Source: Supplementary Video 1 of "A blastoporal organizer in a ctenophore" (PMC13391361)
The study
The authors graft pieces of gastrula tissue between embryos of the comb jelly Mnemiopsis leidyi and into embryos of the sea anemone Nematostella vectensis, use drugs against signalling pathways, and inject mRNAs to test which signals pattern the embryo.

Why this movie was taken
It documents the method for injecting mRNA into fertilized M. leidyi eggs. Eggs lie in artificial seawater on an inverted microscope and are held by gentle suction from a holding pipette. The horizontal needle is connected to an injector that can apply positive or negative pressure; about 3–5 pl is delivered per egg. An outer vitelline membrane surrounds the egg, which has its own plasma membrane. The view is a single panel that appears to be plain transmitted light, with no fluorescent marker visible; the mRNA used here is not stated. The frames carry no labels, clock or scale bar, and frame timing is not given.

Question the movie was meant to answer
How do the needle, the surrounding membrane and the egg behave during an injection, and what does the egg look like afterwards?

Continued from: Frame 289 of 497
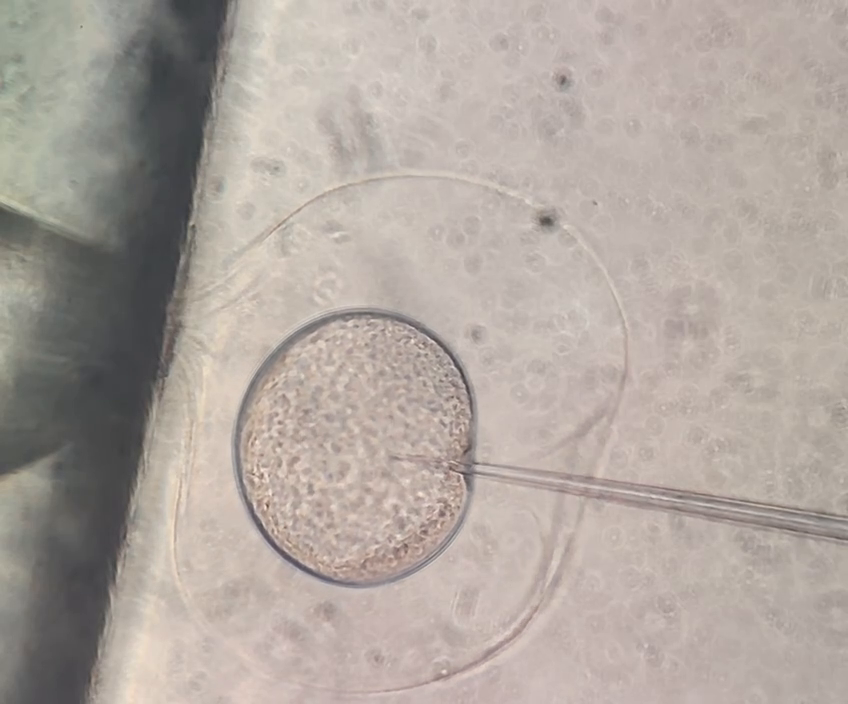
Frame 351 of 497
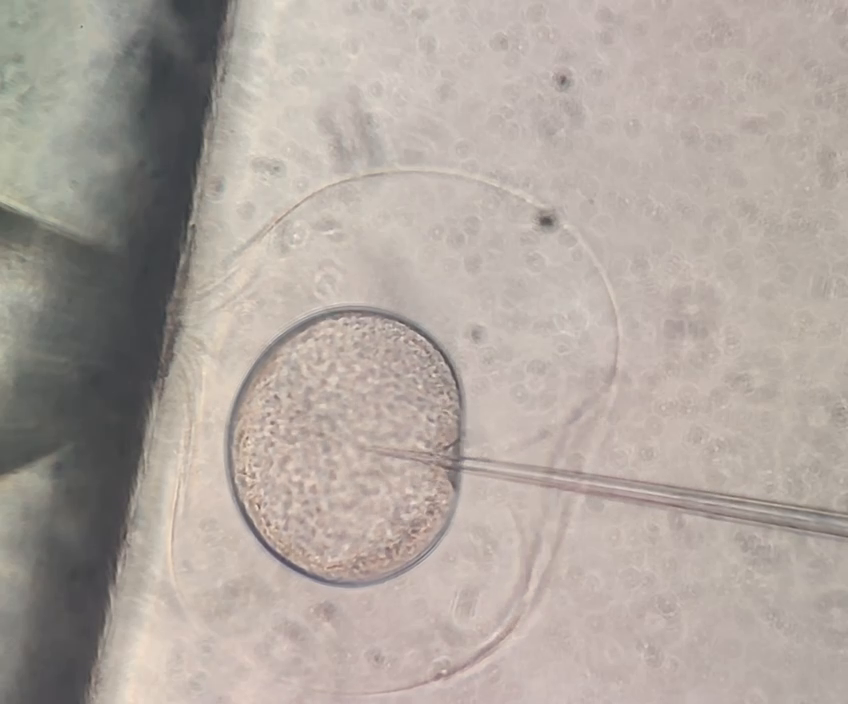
The egg first holds still, then is loaded in two pushes separated by a pause, and finally recoils. During the pushes, pit and tip move inward together, the notch reopens into a creased pocket, and the egg shortens along the needle's axis. The recoil takes up the last third of the interval, slow at first and quicker at the end. As the needle eases back, the pit's base retreats further than the tip, so more fine shaft comes to lie beyond it than at the deepest push.

This sliding adds to the case for puncture, since the cortex's elastic recoil seems to overcome its grip around a hole. It is not decisive: the exposed fine shaft ends only slightly longer than it began, and the pit ends somewhat deeper than at the start. A stretched sleeve of intact membrane is less likely but not excluded. The remaining flattened face suggests that some grip persists.

The vitelline membrane's needle-side flank ends further inward, still dragged by the shaft. The yolk shows no distinct clear droplet near the tip and none leaks, so mRNA delivery remains undemonstrated.

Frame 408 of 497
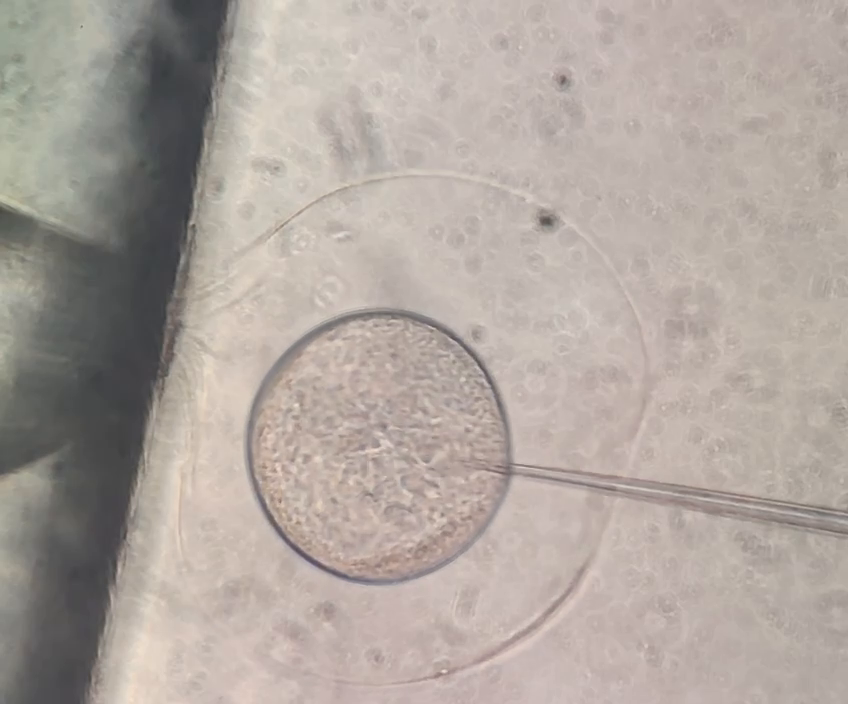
The egg now shows convincing delivery: fluid spreads through its yolk and the cell swells. After a last small recoil the needle holds nearly still and its notch persists. A pale pocket then opens in the yolk just ahead of the tip within a few frames, and sends out branching threads. A pressure pulse probably forces fluid between tightly packed yolk vesicles, so it follows irregular clefts instead of rounding into a droplet. Over the same dozen or so frames the egg's outline, constant until then, grows by about 3% in area, with its far side moving outward and its width increasing. An intact membrane sleeve would balloon smoothly, so puncture is strongly supported. Some threads could be yolk broken by the jet, and mRNA itself is invisible.

The stated few picolitres would be well under 1% of an egg 150–200 µm across (an assumed size; there is no scale here). The swelling therefore suggests a larger dose, unless pressure also lets the squeezed cell spring partly back.

The needle then withdraws quickly until only a short tip remains inside. The notch opens out and the egg becomes nearly circular, as expected of elastic cortex recoil, while withdrawal drags and thins the threads.

The vitelline membrane's needle-side folds largely smooth out as its flank moves outward. No yolk leaks around the shaft, but resealing remains untested while the tip stays in.

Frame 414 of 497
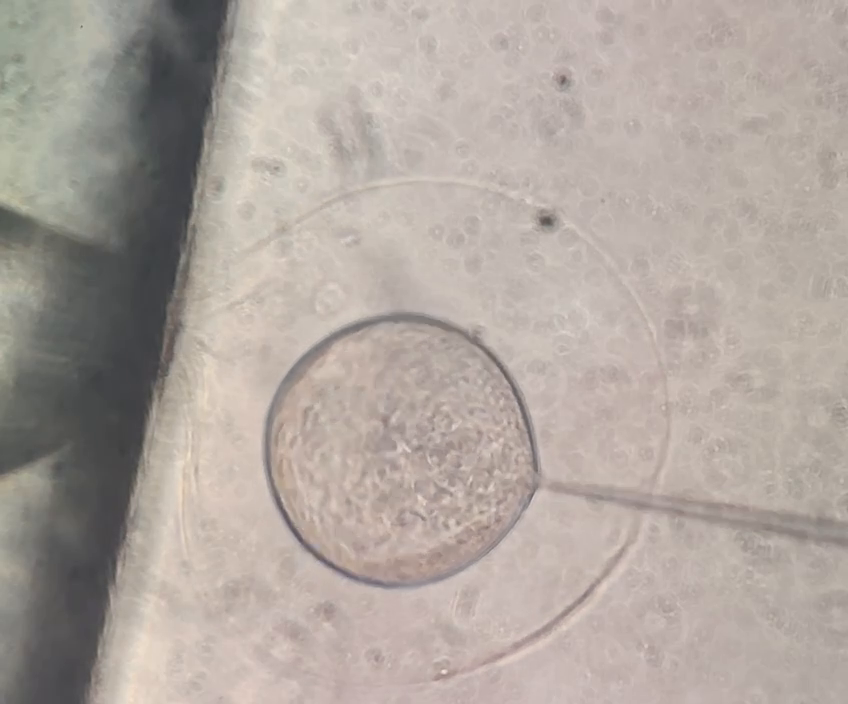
The egg's surface is now clinging to the needle as it leaves, so the load reverses from pushing to pulling. The tip slides back through the surface early on, leaving little or none inside. The contact point changes from nearly flat to a small outward peak, then barely moves until a slight further pull at the end. Plasma membrane and cortex probably adhere to the glass and close snugly around it, resisting release much as they resisted entry.

The near side moves further than the far side, so the egg lengthens slightly along the needle's axis while also being towed away from the holding pipette. The vitelline membrane's needle-side flank follows outward, rounding the envelope.

Pale branching streaks persist in the yolk, as expected if injected fluid or disrupted yolk remains trapped between vesicles; their softer look at the end is mostly motion blur. No yolk escapes at the peak, suggesting a tight seal around the glass, but true resealing can be judged only after the tip detaches.

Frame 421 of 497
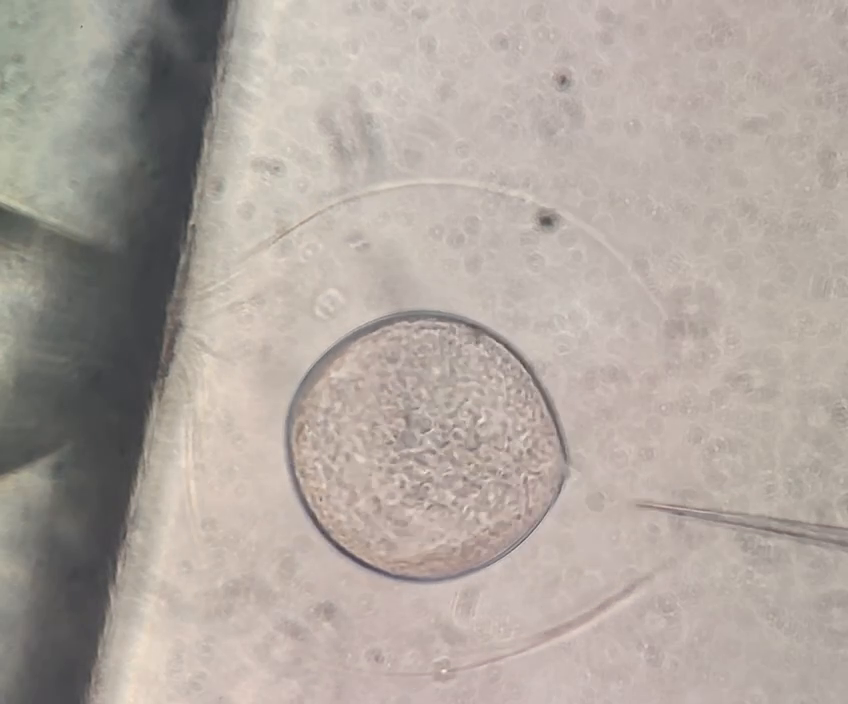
The egg's surface finally lets go of the needle. For about half the interval the egg barely moves; then a fast outward pull tows it away from the holding pipette and stretches the contact point into a broader cone. The tip separates, leaving a clear gap, and the cone shrinks at once to a small, pale nub. This quick, partial recoil fits an elastic cortex freed from adhesion to glass; the nub probably marks the wound, where membrane or cortex has yet to relax.

No yolk streams out, so the hole is probably tiny or closing. In frog and sea urchin oocytes, wounds close by calcium-driven fusion of internal vesicles into a membrane patch and by contraction of an actomyosin ring (PMC8509258); yolk vesicles could serve similarly here, but that is a guess. The pale streaks persist but become shorter and more scattered.

The vitelline membrane now flares outward along the shaft, with the tip apparently still inside it, so its grip outlasts the egg's.

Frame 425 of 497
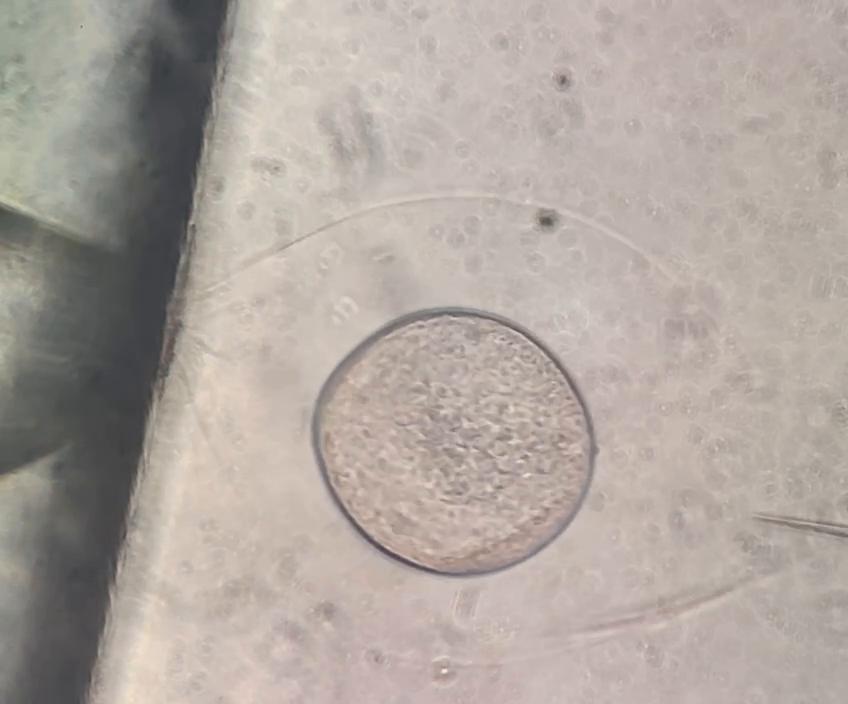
The freed egg rounds up while the vitelline membrane still holds the needle. The cone at the wound flattens almost at once and then changes little, leaving a small, dark bump on a nearly smooth curve, as expected of cortical tension pulling the surface taut. The bump is probably the wound, perhaps a plug of cytoplasm or puckered membrane. The surface line is continuous and no yolk escapes, which fits rapid closure, though a tiny hole could go unseen.

The egg follows the needle outward, about a quarter as far, although a widening gap separates them. Meanwhile the vitelline membrane stretches along the shaft and narrows across it, still pinned at the holding pipette. The pulled envelope therefore probably carries perivitelline fluid and egg along; a hidden strand from the wound would instead keep the cone drawn out. The bump also shifts slightly around the edge, suggesting a small roll.

Motion smears the yolk along the direction of travel, so whether the pale streaks keep their branching or disperse cannot be judged here.

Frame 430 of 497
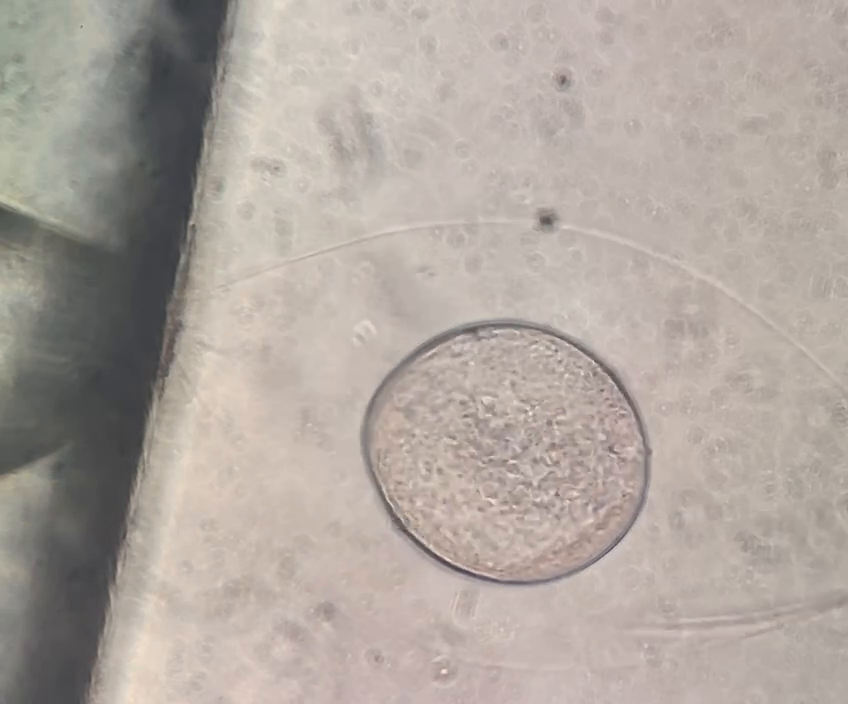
The vitelline membrane is probably still gripping the needle and being drawn out with it, towing the detached egg along. The tip soon leaves the field, but the envelope's near-side flanks follow it outward in a long taper. Its upper flank moves closer to the egg's axis while the holding pipette keeps the opposite side pinned, so the envelope behaves as a tough, stretchable bag.

The egg drifts steadily after the needle, slightly faster toward the end, with no visible strand from the wound. Perivitelline fluid probably carries it, and its very slight lengthening and narrowing may reflect that flow. The wound bump shrinks to a trace on a continuous edge and shifts slightly, suggesting a continuing small roll. No yolk leaks, so the surface withstands this movement, as expected if it has sealed.

Short, pale, irregular lines are again resolved in the central yolk, so motion blur had been hiding them. Some injected fluid or disrupted yolk probably remains between vesicles.

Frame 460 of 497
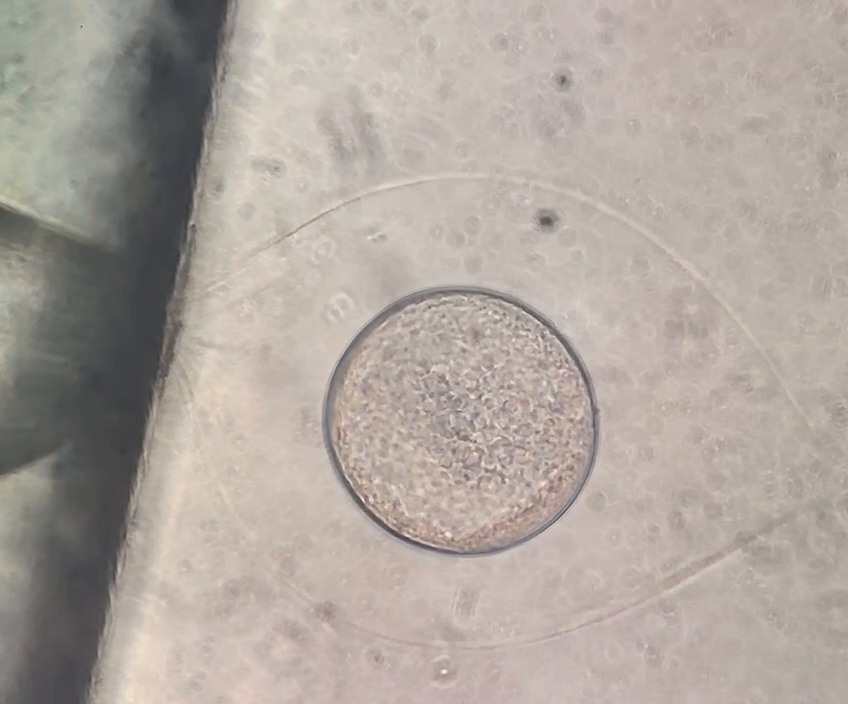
The vitelline membrane is recoiling, and the egg moves back with it toward the holding pipette. The recoil is quick at first and then slows to a creep, as expected of an elastic envelope slowed by fluid drag or its own viscosity. Its flanks spread and its taper shortens, still pointing toward the needle's side. The needle, out of view, has therefore probably slipped partly or wholly free, although easing the needle back could produce the same slackening.

The egg, stretched obliquely at the start, becomes almost circular, mostly during the fast phase. Its elongation thus came from the pull, probably through moving perivitelline fluid, and its intact cortex restored the shape.

The wound remains a tiny nub on a continuous edge, with no leaking yolk, which strengthens the case for resealing. Now that motion blur has gone, the central yolk shows a mosaic of rounded outlines with pale edges. It was not there before injection: the central texture is nearly twice as strong as then, while the outer yolk looks much as it did, so focus alone cannot explain it. Injected fluid has probably spread between the yolk vesicles and stayed there, outlining them, although yolk reorganized by the jet could look the same.

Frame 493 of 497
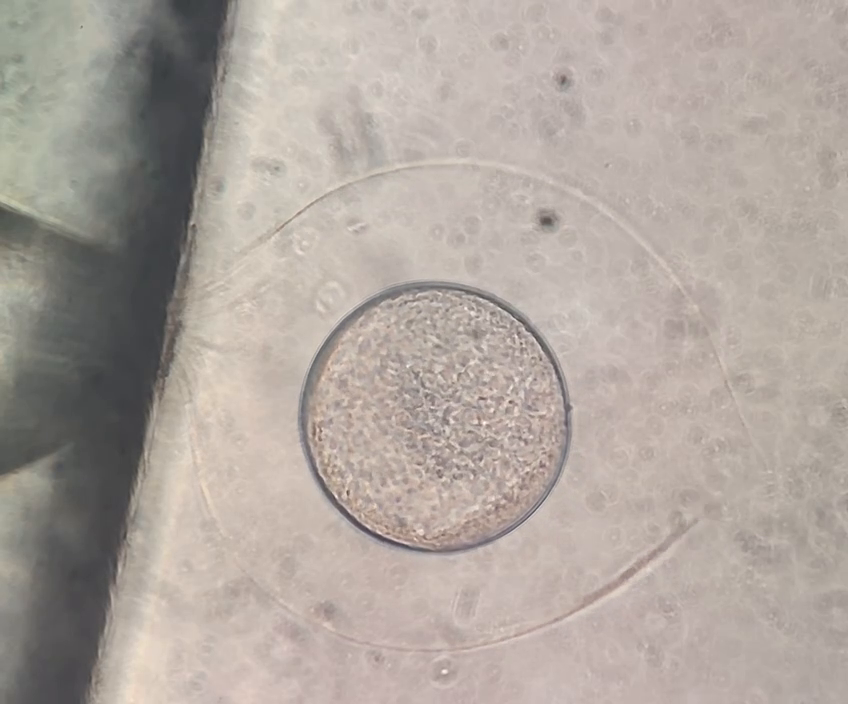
The vitelline membrane keeps creeping back toward its rounded shape, ever more slowly, as expected of a viscoelastic envelope nearing rest. Its stretched flanks pull back toward the egg, while it bulges wider on the opposite flank and near the holding pipette. The ends of the taper are now within view with no needle between them, so release is much more likely than the needle merely being eased back. The flanks do not visibly meet, which could reflect the puncture, a small tear, or a stretch of envelope out of focus. The thickening at the end of one flank is no new damage: the same flank was already thickened where it met the shaft in the first frame, so it is probably a lasting fold.

The egg drifts the same way but much less than the retreating flanks, probably carried by perivitelline fluid. It becomes slightly rounder and its size holds steady, with an outline about 3–4% larger in area than in the first frame, in keeping with retained injected fluid. The nub keeps its place, so rolling has stopped. With no leak or collapse, the wound has probably sealed. The mosaic in the central yolk persists at the same strength, so whatever injection left there is not dispersing quickly. The peripheral granular band persists. No furrow has formed, so survival and mRNA translation remain untested here.

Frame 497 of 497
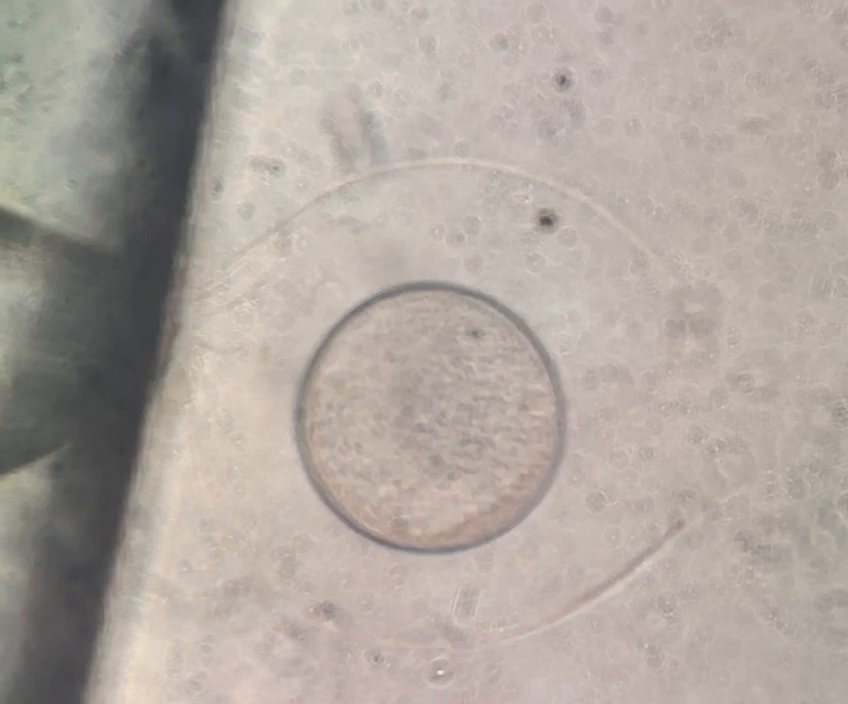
The egg and its vitelline membrane show no new response beyond the last slow recoil. The thickened end of the membrane's flank retreats slightly toward the holding pipette and the egg creeps the same way by much less, so the stretched envelope is still relaxing a little.

The egg, membrane and pipette edge blur together in the last two frames, so the faded yolk mosaic, the lost nub and a dark spot standing out within the egg's outline are not evidence of change in the cell. Much of the envelope fades while its thickened edge stays visible, so the flanks could meet unseen and a tear cannot be inferred.

The egg ends round and slightly larger in outline than before injection, with no leak or furrow. It has survived mechanically, having dented, been punctured in all likelihood, swelled and apparently resealed. Resealing probably retains the injected mRNA, but its translation and normal cleavage would have to be tested later; in other *Mnemiopsis* work, fluorescent proteins became visible about 4 hours after mRNA was injected into the uncleaved egg (PMC7441587).

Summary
The uncleaved *Mnemiopsis* egg behaves as a yolk-filled body under a tough, elastic surface, floating in a loose vitelline membrane tethered to the holding pipette. In frame 1 the needle already lies within the membrane's outline. From frames 45 to 216 the egg dimples, slides, rolls about 14° with the needle (mostly frames 63–90) and folds into a conical pit. By frame 194 it is about one-sixth shorter along the needle and slightly wider across it. A fine line appears beyond the pit from about frame 200. At the jab near frame 262 the tip passes the egg's centre while the pit's base barely advances, which suggests puncture. The base slides on the shaft again during the recoil of frames 333–351. With the needle still, a pale pocket opens at the tip near frame 391 and branches through the yolk until frame 404, while the egg's outline grows about 3% in area, probably from the injection pulse. The surface then clings to the withdrawing tip, releases it at frame 420 and rounds up. The vitelline membrane stretches after the needle until about frame 430, then recoils with slowing creep. The egg ends round and uncleaved, with a changed central yolk.

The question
The movie answers this largely. It shows the mechanics clearly: the egg yields before probable breakthrough (frames 45–264), clings during withdrawal (408–419) and regains its shape (421–497). The vitelline membrane drags on the needle throughout, probably gripping it at a hole already present in frame 1, although the crossing is never sharply seen. The exact moment of puncture is uncertain; frames 262, 333–351 and 391–404 give the best evidence. Delivery of fluid rests on two signs that start together, the branching pale streaks and the swelling; mRNA is invisible. Afterwards the egg looks intact, with no visible leak. Its outline is 3–4% larger in area than in frame 1, and its central yolk keeps a mosaic of pale-edged vesicles that was absent before. The dark spot in frame 497 matches a fixed speck seen beside the egg in frames 194 and 264, so it is debris. Translation and development are not shown.

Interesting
1. The egg folds deeply before probable puncture, then largely recovers. An elastic cortex and spare membrane could together absorb the load. I am confident of the deformation but unsure of its source. Force-calibrated needles, a membrane dye and actin disruption could separate the two contributions.

2. The injected fluid branches instead of forming a droplet, and the central yolk texture stays nearly twice as strong as before injection through frame 495, the last sharp frame. Fluid may lodge between yolk vesicles, so mRNA could begin unevenly distributed. The swelling is also more than a few picolitres should give in an egg of the usual size (assumed, as there is no scale). I am confident of the lasting change and the swelling, but only moderately confident of their cause, because stirred yolk or release of the squeezed cell could contribute. Co-injected fluorescent dextran, with tagged mRNA followed through cleavage, would test this against a needle-only control and a calibrated dose.

3. The pulled cone shrinks to a nub between frames 420 and 430, without visible leakage. This could reflect rapid wound closure, a cytoplasmic plug or simple elastic relaxation. A similar bump lay close to the contact site before the needle arrived, so the nub alone does not prove a wound. I am confident of the shrinkage but only moderately confident of sealing. Dye-entry tests at successive times, calcium imaging and calcium-free seawater would distinguish these possibilities.

